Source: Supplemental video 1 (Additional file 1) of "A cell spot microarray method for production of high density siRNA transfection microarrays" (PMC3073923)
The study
The authors develop a cell spot microarray for RNAi screening. Mixtures of siRNA, transfection lipid and extracellular matrix (Matrigel) are printed as small spots on untreated hydrophobic polystyrene. A suspension of adherent cells is put over the array, left for a short time (commonly 5 to 15 min), and unattached cells are washed off. The plain plastic between spots is not strictly cell-repellent.

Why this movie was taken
It is part of the basic description of the method. It shows PC-3 human prostate cancer cells seeded on an array with 200 µm printed spots; the field is a single panel. Imaging is label-free phase contrast with a x20 objective, so there are no fluorescent markers. The outline of the printed spot is not marked, no siRNA treatment is stated for this movie, and there is no scale bar or printed clock. Images were taken every 30 min, stated as 72 h in total (138 frames at that interval would be about 69 h).

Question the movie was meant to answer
How do cells seeded on a printed spot behave over several days of culture, and where are they relative to the spot and the surrounding plastic?

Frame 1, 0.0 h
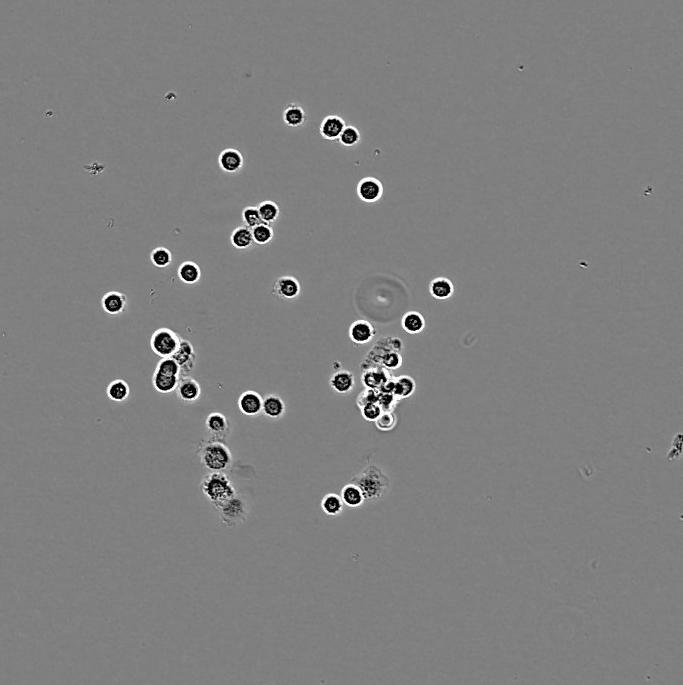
PC-3 cells, an adherent, androgen-independent prostate cancer line, have just been caught by a printed spot of Matrigel, transfection lipid and siRNA. Matrigel is rich in laminin and collagen IV, which integrins bind. In adherent cells generally, that binding triggers actin-driven spreading, then traction, migration and division, while the cells take up lipid-siRNA complexes from beneath them. Bare hydrophobic polystyrene offers few adhesive ligands at first, but it can adsorb proteins from serum or secreted by the cells. The experiment therefore asks whether cells stay on the spot as they spread and multiply over about three days, or colonise the plastic.

At present the population is in early attachment. Most of its roughly 40 cells are still spheres, tall enough to carry strong phase halos, so they are held by small contacts that survived the wash. A few at the lower edge of the group have begun to flatten, with thin, granular, halo-free margins, so spreading is not synchronous. The cells occupy a roughly round patch with almost none outside, which suggests selective capture by the unmarked spot. Some sit in clumps, probably carried over from incomplete dissociation; the pale, hollow-looking cell in the largest clump may be damaged, but one frame cannot show this.

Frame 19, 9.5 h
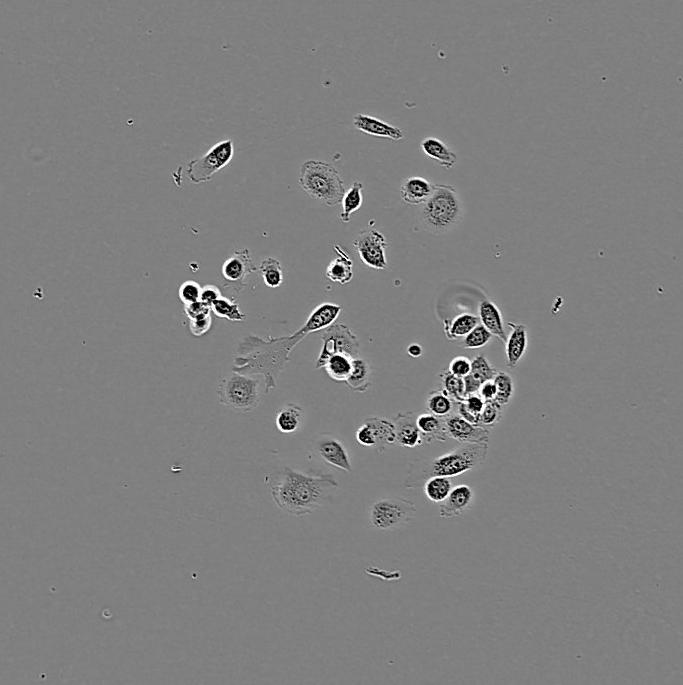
The attached cells have gone from holding on to pulling and crawling, and they started early. About half already show thin, spread margins at 0.5 h, so integrin engagement and actin-driven spreading probably began within minutes of seeding; the rest lagged, and some are still round now. By 1.6 h one cell has stretched across more than a third of the patch behind a broad fan, so polarised motility begins within two hours. Cells then change shape and neighbours repeatedly, and near the middle one now extends a broad, thin lamella joined by a narrow neck to its compact body, again suggesting protrusion ahead of a lagging rear.

Migration stays inside the patch, whose limits hold relative to a fixed blemish although the field shifts. Border cells lie elongated along its rim, probably because adhesion drops sharply there. The large clump is loosening as its outer cells spread, while several round cells have gathered at the opposite border, so clumps also form on the spot.

Cell number has risen little if at all, and no division is clear. A bright, round cell persisting near the centre for hours is unlikely to be in normal mitosis; it may be poorly attached or perched on neighbours.

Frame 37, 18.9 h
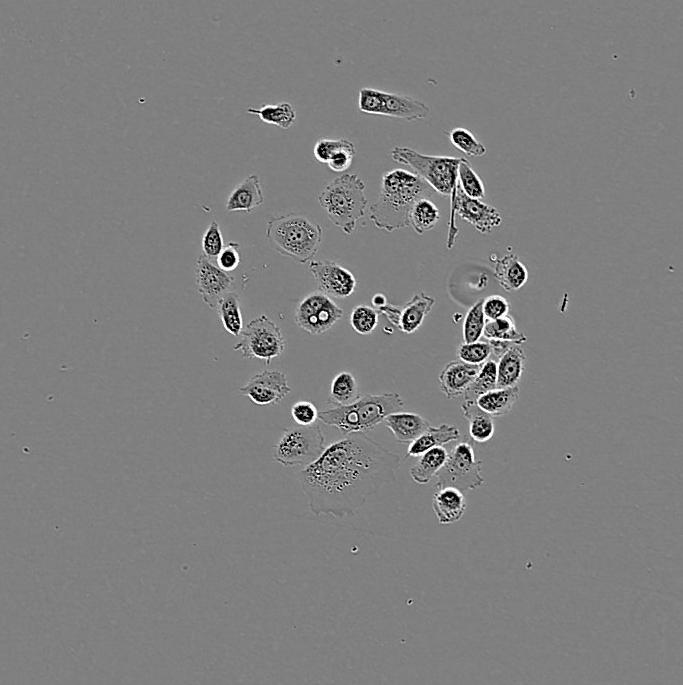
The cells now trade clump for substrate contacts: both clumps present at 9.5 h have opened, with their members flattened or strung along the patch border, though a few remain round. Integrin traction probably now outcompetes cell-cell cohesion. The perched round cell near the centre has left its neighbour, supporting poor attachment rather than mitosis. Neighbours keep exchanging places, yet the patch has not expanded, so cells reaching its rim turn or stop there, consistent with a continuing adhesive boundary.

Two spread cells carry phase-lucent vacuoles. In the one near the centre, several small vacuoles at 14.2 h become two large ones by 16.3 h, suggesting fusion, while the cell itself barely moves; in the other, an elongated vacuole rounds up and shrinks. Macropinosomes or swollen endosomes are plausible, perhaps loaded with lipid complexes, but phase contrast cannot show their contents.

Numbers stay near 45, so growth still lags. A tight round pair on the side away from the larger former clump is two cells that met: they are separate spheres at 17.3 and 17.9 h and touch only from 18.4 h.

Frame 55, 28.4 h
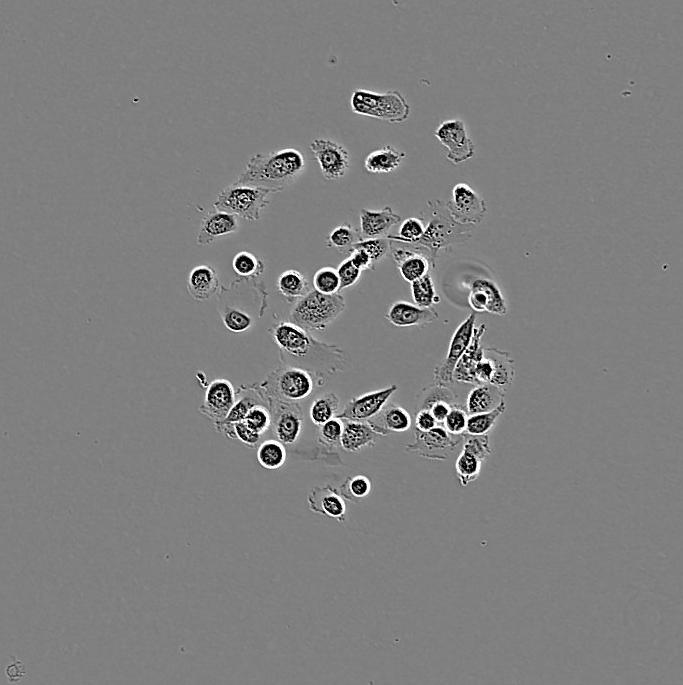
The cells keep cycling between spreading, retracting and regrouping, still confined to the same patch relative to the blemish. The broad, flat cell of 18.9 h has lost that form by 20.5 h, and long spindles stretched along the border from about 22 to 25.8 h are gone by 26.8 h, so many adhesions probably turn over within a few hours. The vacuolated central cell is an exception: it has stayed spread in almost the same place since about 12 h.

Contacts re-form as well: by 28.4 h, cells have joined into a chain across the middle and a new cluster on the border opposite the blemish. I therefore overstated traction's win over cohesion; the balance shifts locally.

Several cells round up together at 26.8 h. On the lower-left border a large sphere at 27.3 h is perhaps replaced by two smaller touching ones at 27.9 h, which would suit a first division, with numbers perhaps near 50, but no cleavage furrow is clear and crowding leaves it uncertain. The two round cells that met at the upper border stay a bright, irregular body among neighbours for hours instead of spreading, so they are probably poorly attached.

The large vacuoles are gone by 22.1 h, which favours transient endosomal swelling over lasting damage.

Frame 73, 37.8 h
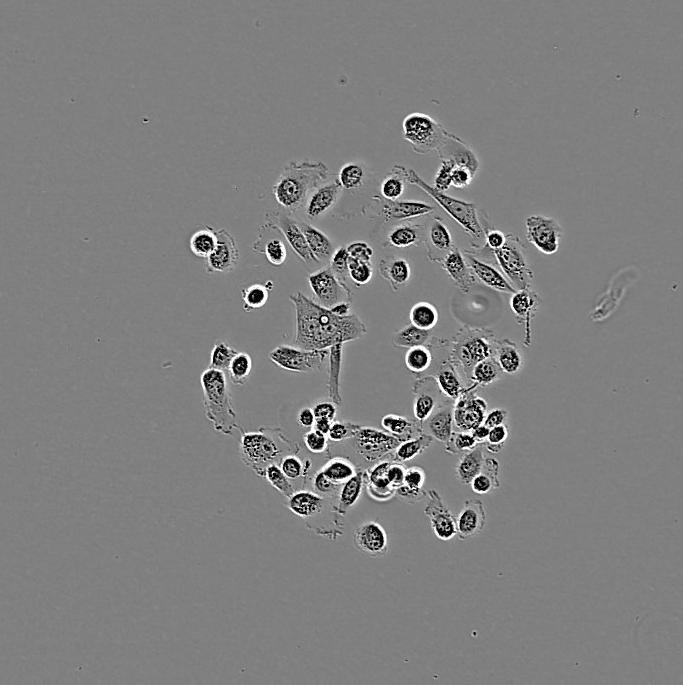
The population is now growing: about 50 cells have become roughly 70, more than visible immigration into the patch explains, so division has probably begun even though no furrow is resolved. In the lower middle an unusually large sphere at 30.5 and 31.0 h is replaced by two smaller ones at 31.5 h, a probable mitosis. Rounded cells recur, and smaller round ones gather in clusters, as mitosis followed by delayed respreading would produce. Some lobed bodies could instead be blebbing or dying cells.

Most additions stay within the patch, packing its lower half, although border cells now sit somewhat beyond the blemish, perhaps a first slight expansion. At 31.5 h a large granular cell also lies far out on the plastic, spread into a fan on one side; it is rounder by 33.1 h, then out of view. Its origin is unknown, but the plastic can probably support some adhesion.

The broad central cell stays spread throughout, becoming polygonal with pointed corners, probably tension between durable adhesions. It is the vacuolated cell of 18.9 h and has now held its place for about a day, while its neighbours come and go. Two new vacuoles, visible in it by 34.7 h, become one by 37.8 h through fusion or loss, echoing its earlier vesicle remodelling.

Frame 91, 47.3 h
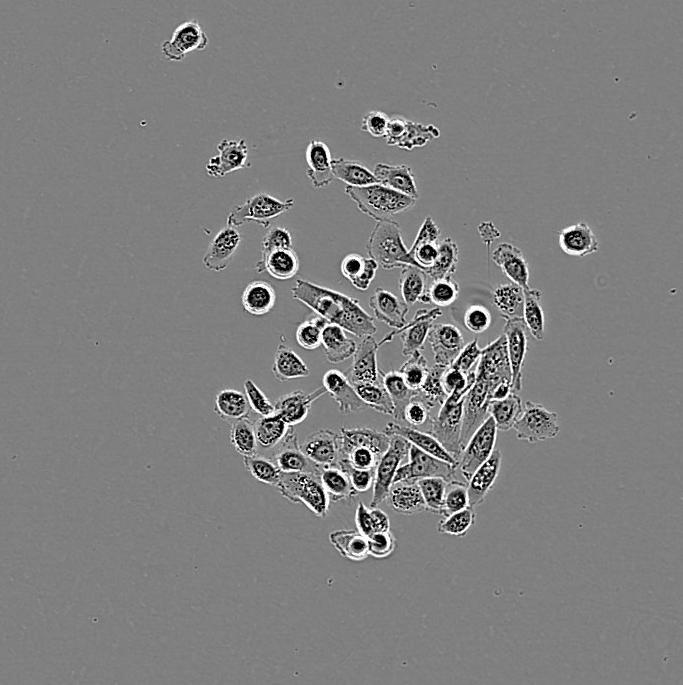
Division is now clear, and the patch edge holds back some cells while leaking others. At the upper border a spread cell at 38.9 h becomes a bright sphere at 39.4 h and two touching cells at 39.9 h; these flatten by 40.5 h and draw apart at 41.0 h, still trailing thin threads. Retraction into a sphere, a quick split and respreading fit mitosis far better than detachment.

At 44.1 h border cells line the upper rim in a curved chain, and one at its side stretches a thread-like process along the edge, as expected if traction is guided by an adhesive boundary. By 47.3 h that chain has broken up and several cells sit on the plastic beyond it. The farthest carries a broad fan at 45.7 h and is farther out 1.6 h later, so it is probably crawling rather than drifting. Another, opposite, stays outside throughout, alternately spreading and rounding. My earlier view that cells turn or stop at the rim was therefore too strict; adsorbed or secreted matrix proteins probably make the plastic weakly adhesive.

Most cells still remain inside, where elongated neighbours pack and align on the side near the blemish. Numbers are roughly in the 70s. The broad central cell seems to share one taut, triangular outline with neighbours pressed against it at 40 to 43 h; at 43.6 h the group comes apart, leaving an elongated cell. Its large vacuole is gone by 41.0 h, while a neighbour is multiply vacuolated at 42.6 h.

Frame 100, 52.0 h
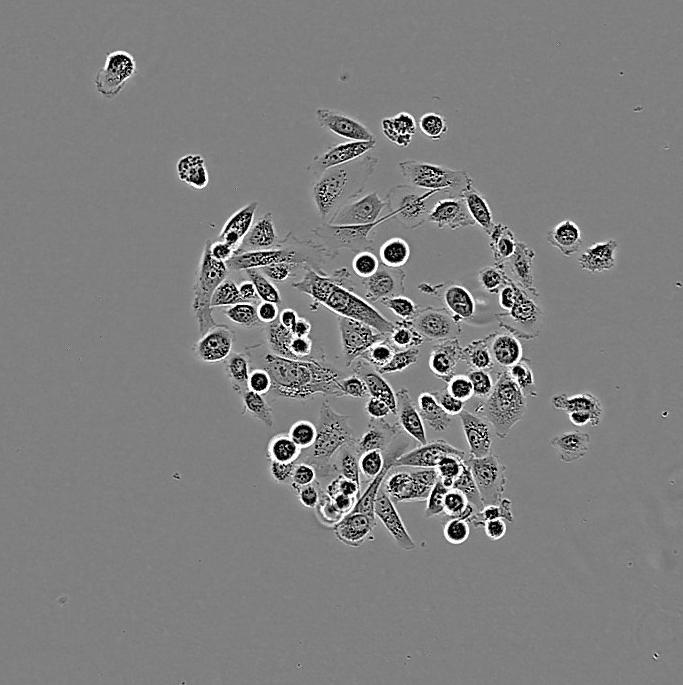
Division now happens both on and off the spot. Inside the left of the patch, a large sphere at 47.3 h is a pair at 47.8 h that begins to spread by 48.4 h. Off the spot, a lone cell on the plastic, beyond the blemish side of the patch, is a bright sphere at 48.4 h, a touching pair by 48.9 h and two spread, separating daughters by 50.5 h. No furrow is caught, but the sequence matches the division seen earlier at the border. A second cell farther down that side probably does the same: it is round at 48.4 h and paired by 49.4 h. So the plastic supports enough adhesion for daughters to respread, and leakage can seed growth outside.

Numbers have risen to perhaps 85 to 95, strengthening the case that division drives growth. Not all round cells are mitotic, though, since lobed clusters last for hours.

The farthest cell keeps crawling but swings its lamella to different sides, as if without a stable direction cue. The long central cell holds its shape while neighbours rearrange, so its adhesions remain unusually durable.

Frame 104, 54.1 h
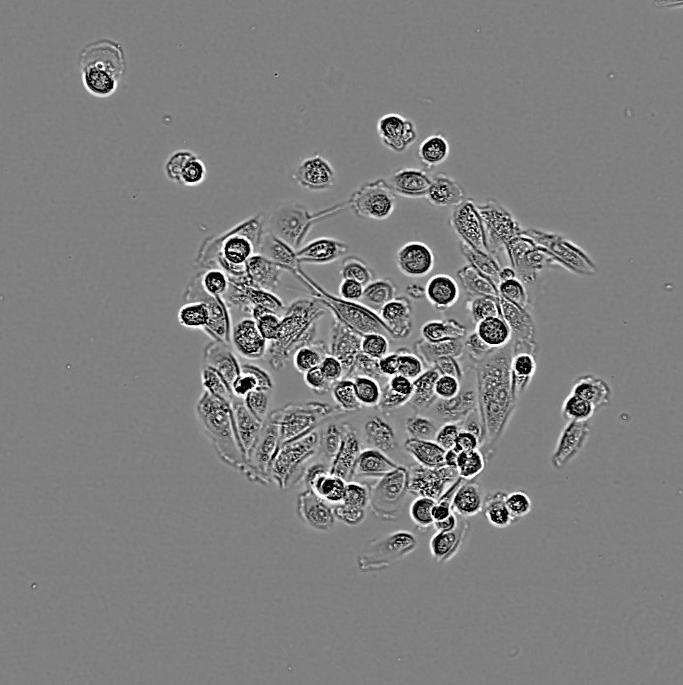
Division continues inside the patch. One of two bright spheres in its upper half elongates at 53.1 h, is a pair of small spheres at 53.6 h and two touching cells at 54.1 h, which fits mitosis. Its larger neighbour stays round for the whole two hours, and another nearby cell, round from 52.6 h, has not split either; slow mitosis or poor attachment could explain both. Focus shifts at 54.1 h, so weaker halos there do not show flattening.

Traffic across the rim runs both ways. Two cells on the plastic, probably the earlier daughters, elongate and join the blemish-side border by 53.6 h, while opposite, broad flat cells fill the lower border. The farthest cell reverses its lamella between 53.1 and 54.1 h, again suggesting unstable polarity.

The long central cell narrows, its broad end becoming a thin tail by 54.1 h, so its adhesions were longer-lived, not permanent.

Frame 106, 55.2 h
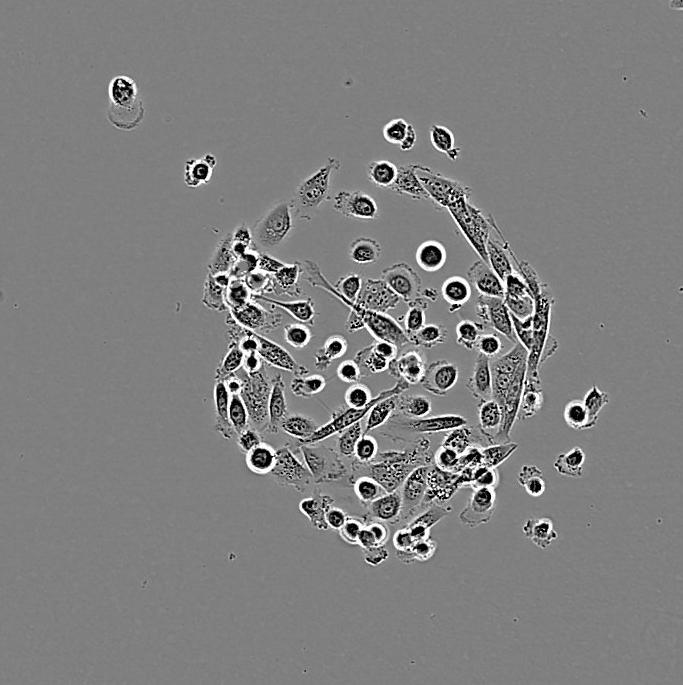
Cells along the rim opposite the former upper-left clump are aligning into a longer, more continuous arc. At 54.1 h several lay side by side or pointed outward; by 55.2 h they are slender and nearly end to end. That fits traction focused along an adhesive limit, with neighbours limiting sideways spread. Elsewhere on the rim, cells gather into a tight cluster, so the border does not impose one arrangement. Sharper focus after 54.1 h exaggerates some halos and ragged margins.

The two bright spheres in the upper half stay unsplit, now for about 2.5 h or more, making ordinary mitosis less likely than mitotic delay or poor attachment. Just below them, a lobed body becomes two blebbing, then separate cells, a probable division. A lower-border cell rounds up by 55.2 h, perhaps entering mitosis.

The farthest cell compacts at 54.7 h, then re-forms its lamella on the opposite side: polarity collapses before reversing. The long central cell's tail widens at its tip, suggesting renewed protrusion.

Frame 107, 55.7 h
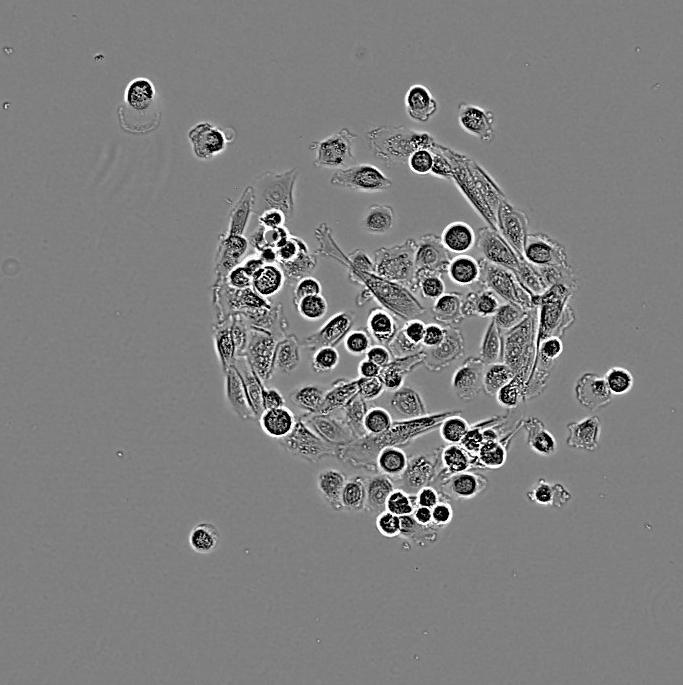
The cells keep regrouping locally. In the upper-left clump, a flattened cell is probably now the large sphere, and the cell beside it has withdrawn its long process and rounded against a neighbour. The lower border gathers tight clusters of spheres. Local adhesion loss and cortical contraction fit these changes, and rounding triggered by partial loss of adhesion can superficially resemble mitotic rounding (PMC10165398). The population as a whole is not rounding up, however: the number of compact round cells is no higher than half an hour earlier, and a focus change makes many cells look rounder. A round cell also appears isolated on the plastic, too far out to have crawled there, so it probably settled from suspension.

Other cells stay spread or re-adhere. The probable daughters below the two bright spheres have flattened, strengthening the case for division. Those spheres remain unsplit after more than 3 h, and the rounded lower-border cell has not divided either.

The rim arc loosens where cells broaden and push lamellae outward, so its alignment was partly temporary. The farthest cell keeps its lamella's direction and advances toward it by about a body length in half an hour.

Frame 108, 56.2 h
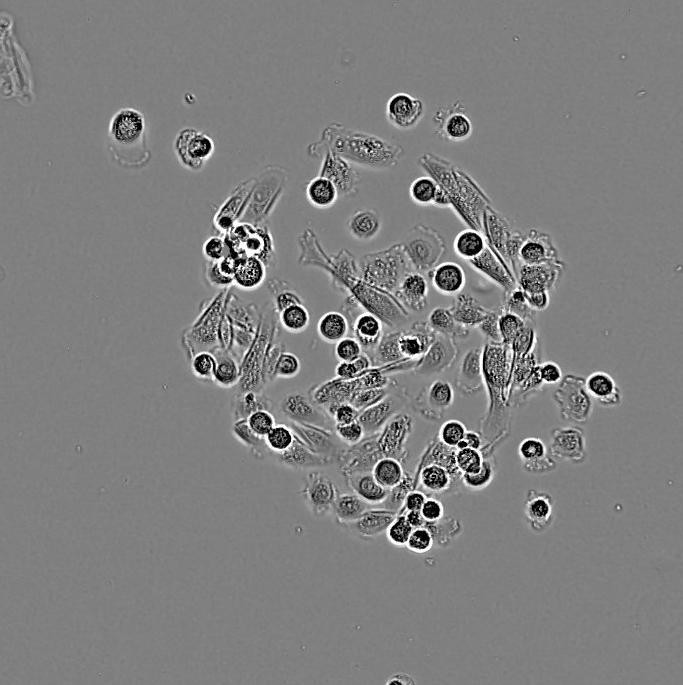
Another cell on the patch has probably just divided. The large sphere on the lower-left border is replaced within half an hour by two smaller touching spheres in almost the same place, as expected of mitosis, although no furrow is caught. A sphere nearer the middle may also have given a pair, but crowding leaves that uncertain.

Elsewhere, adhesion remains uneven. The two bright upper spheres are still whole after about 3.5 h and have now separated, one apparently shifting to the rim, which favours weak attachment for that cell. A spindle near the centre and an elongated cell near the upper border have rounded, and the long lower spindle has lost its tapering process, while a left-border cell fans outward onto the plastic. The long central cell stays spread.

The isolated round cell has vanished, supporting a loose cell from suspension. The farthest cell, by contrast, advances about a body length behind its unchanged lamella, so its polarity now yields directed crawling.

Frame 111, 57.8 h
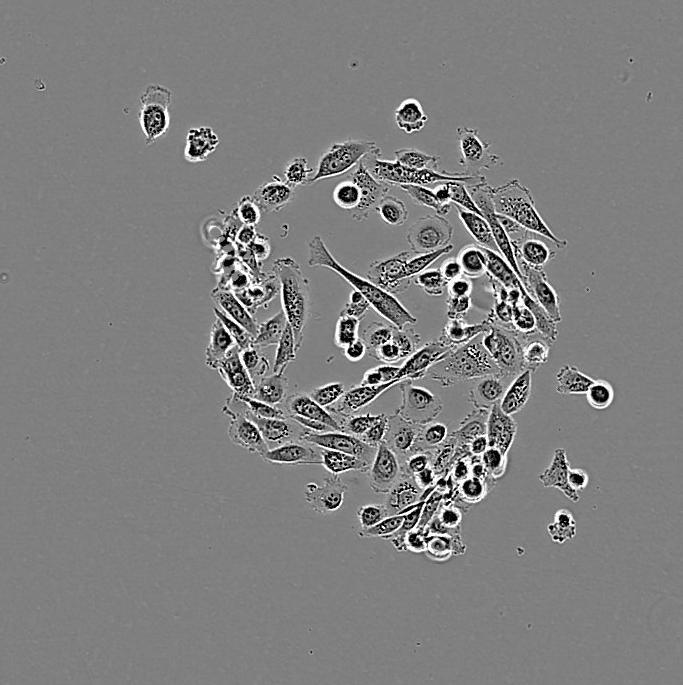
Daughter cells and neighbours rebuild adhesions and spread across the patch. The two probable daughters on the lower-left border respread in turn: only one sphere remains at 56.8 and 57.3 h and none by 57.8 h, supporting that division. Round cells become modestly fewer overall; sharper focus after 56.2 h sharpens every margin, so it should not be read as a general recovery.

Flattened cells now line up around much of the rim. Upper-left cells appear to crawl along it, narrowing the gap at the top, as expected if the adhesive edge guides traction. The upper-left clump stays tangled and lucent, perhaps with dying members.

Proliferation probably continues. A sphere left of the middle becomes a short rod at 57.8 h, suggesting anaphase or early cytokinesis. Of the two bright upper spheres, the one nearer the blemish is replaced by smaller round bodies at 57.8 h after at least five hours, so mitotic delay remains plausible; weak attachment was too strongly favoured.

The farthest cell reverses its lamella again, so its directed crawl was brief.

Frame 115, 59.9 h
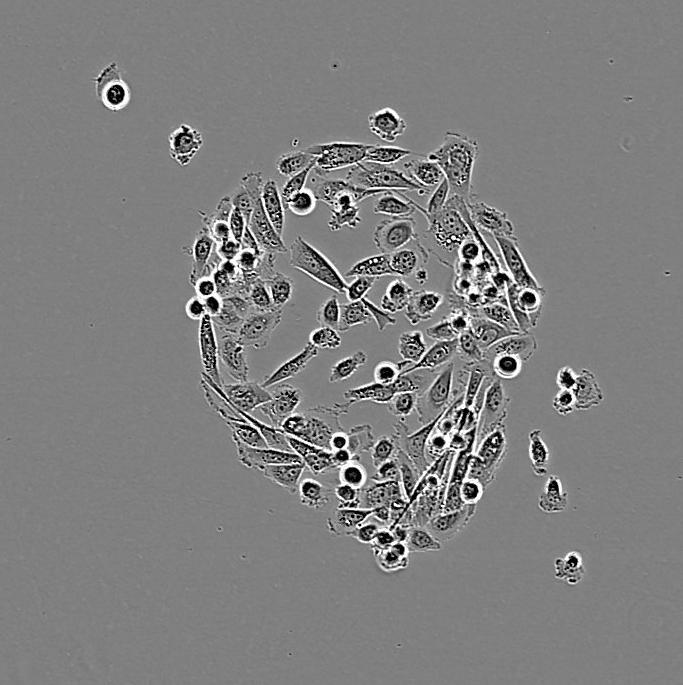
Cell division now comes in a burst. By 59.4 h two adjoining spheres at the lower tip of the patch have become a compact foursome, most simply two near-simultaneous mitoses. A large sphere on the lower-left border gives a pair by 59.4 h, and another on the left border does so by 59.9 h. No furrow is caught, but large spheres repeatedly give two smaller ones within about half an hour. The rod left of the middle and its companion become three touching spheres, then three flattened cells by 58.9 h, supporting that division. Off the spot, a sphere beside a spread cell splits too. Numbers are probably past 100.

Long-rounded cells end less cleanly. The remaining bright upper sphere, round for about six hours, is replaced at 58.3 h by lobed, blebbing bodies that join a clump beside the blemish, so a delayed or failed mitosis and cell death are both possible. A different cell, round at the upper border since 56.2 h, becomes a pair at 58.9 h, and that pair also looks ragged.

In the upper-left clump, many cells flatten along the rim, weakening my suggestion of death. The long central cell shifts its bulk to the opposite end, leaving a thin tail: its polarity has probably reversed. The farthest cell rounds, with its lamella still swinging.

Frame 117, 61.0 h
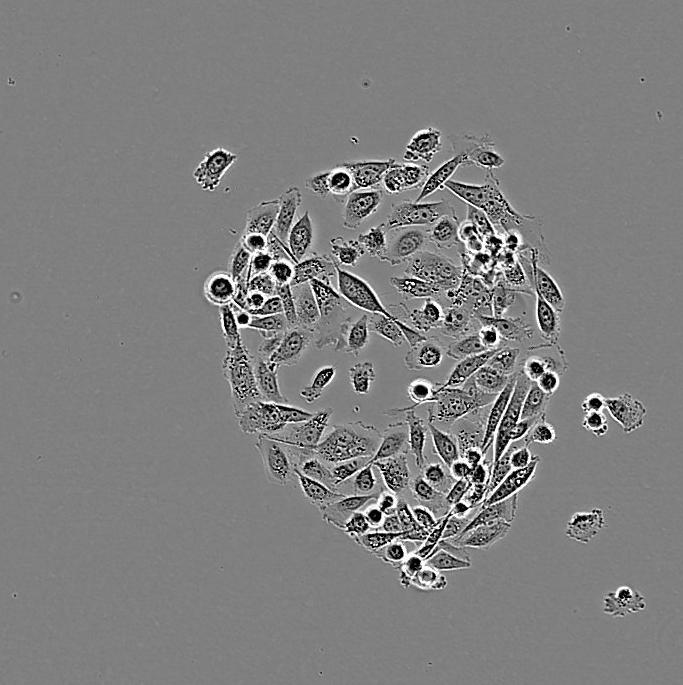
Division continues while adhesion on the plastic proves fragile. A large sphere on the right border has become two small touching spheres by 60.4 h, still paired at 61.0 h. Near the lower border, another sphere is probably replaced by two smaller ones by 61.0 h, although crowding makes that less certain. The presumed daughters on the left border flatten into wedge-shaped cells by 60.4 h, supporting that division.

The farthest cell loses its remaining lamella, is a bare sphere at 60.4 h and has vanished by 61.0 h, so it probably detached, perhaps while entering mitosis. A large sphere simultaneously appears on the left border; it could be that cell resettling or a local cell rounding up. One crawler on the right instead reaches the patch border, while the off-spot daughters remain round.

The long central cell's broad front narrows into a thin process, leaving a two-ended spindle, so its reversed polarity has not held.

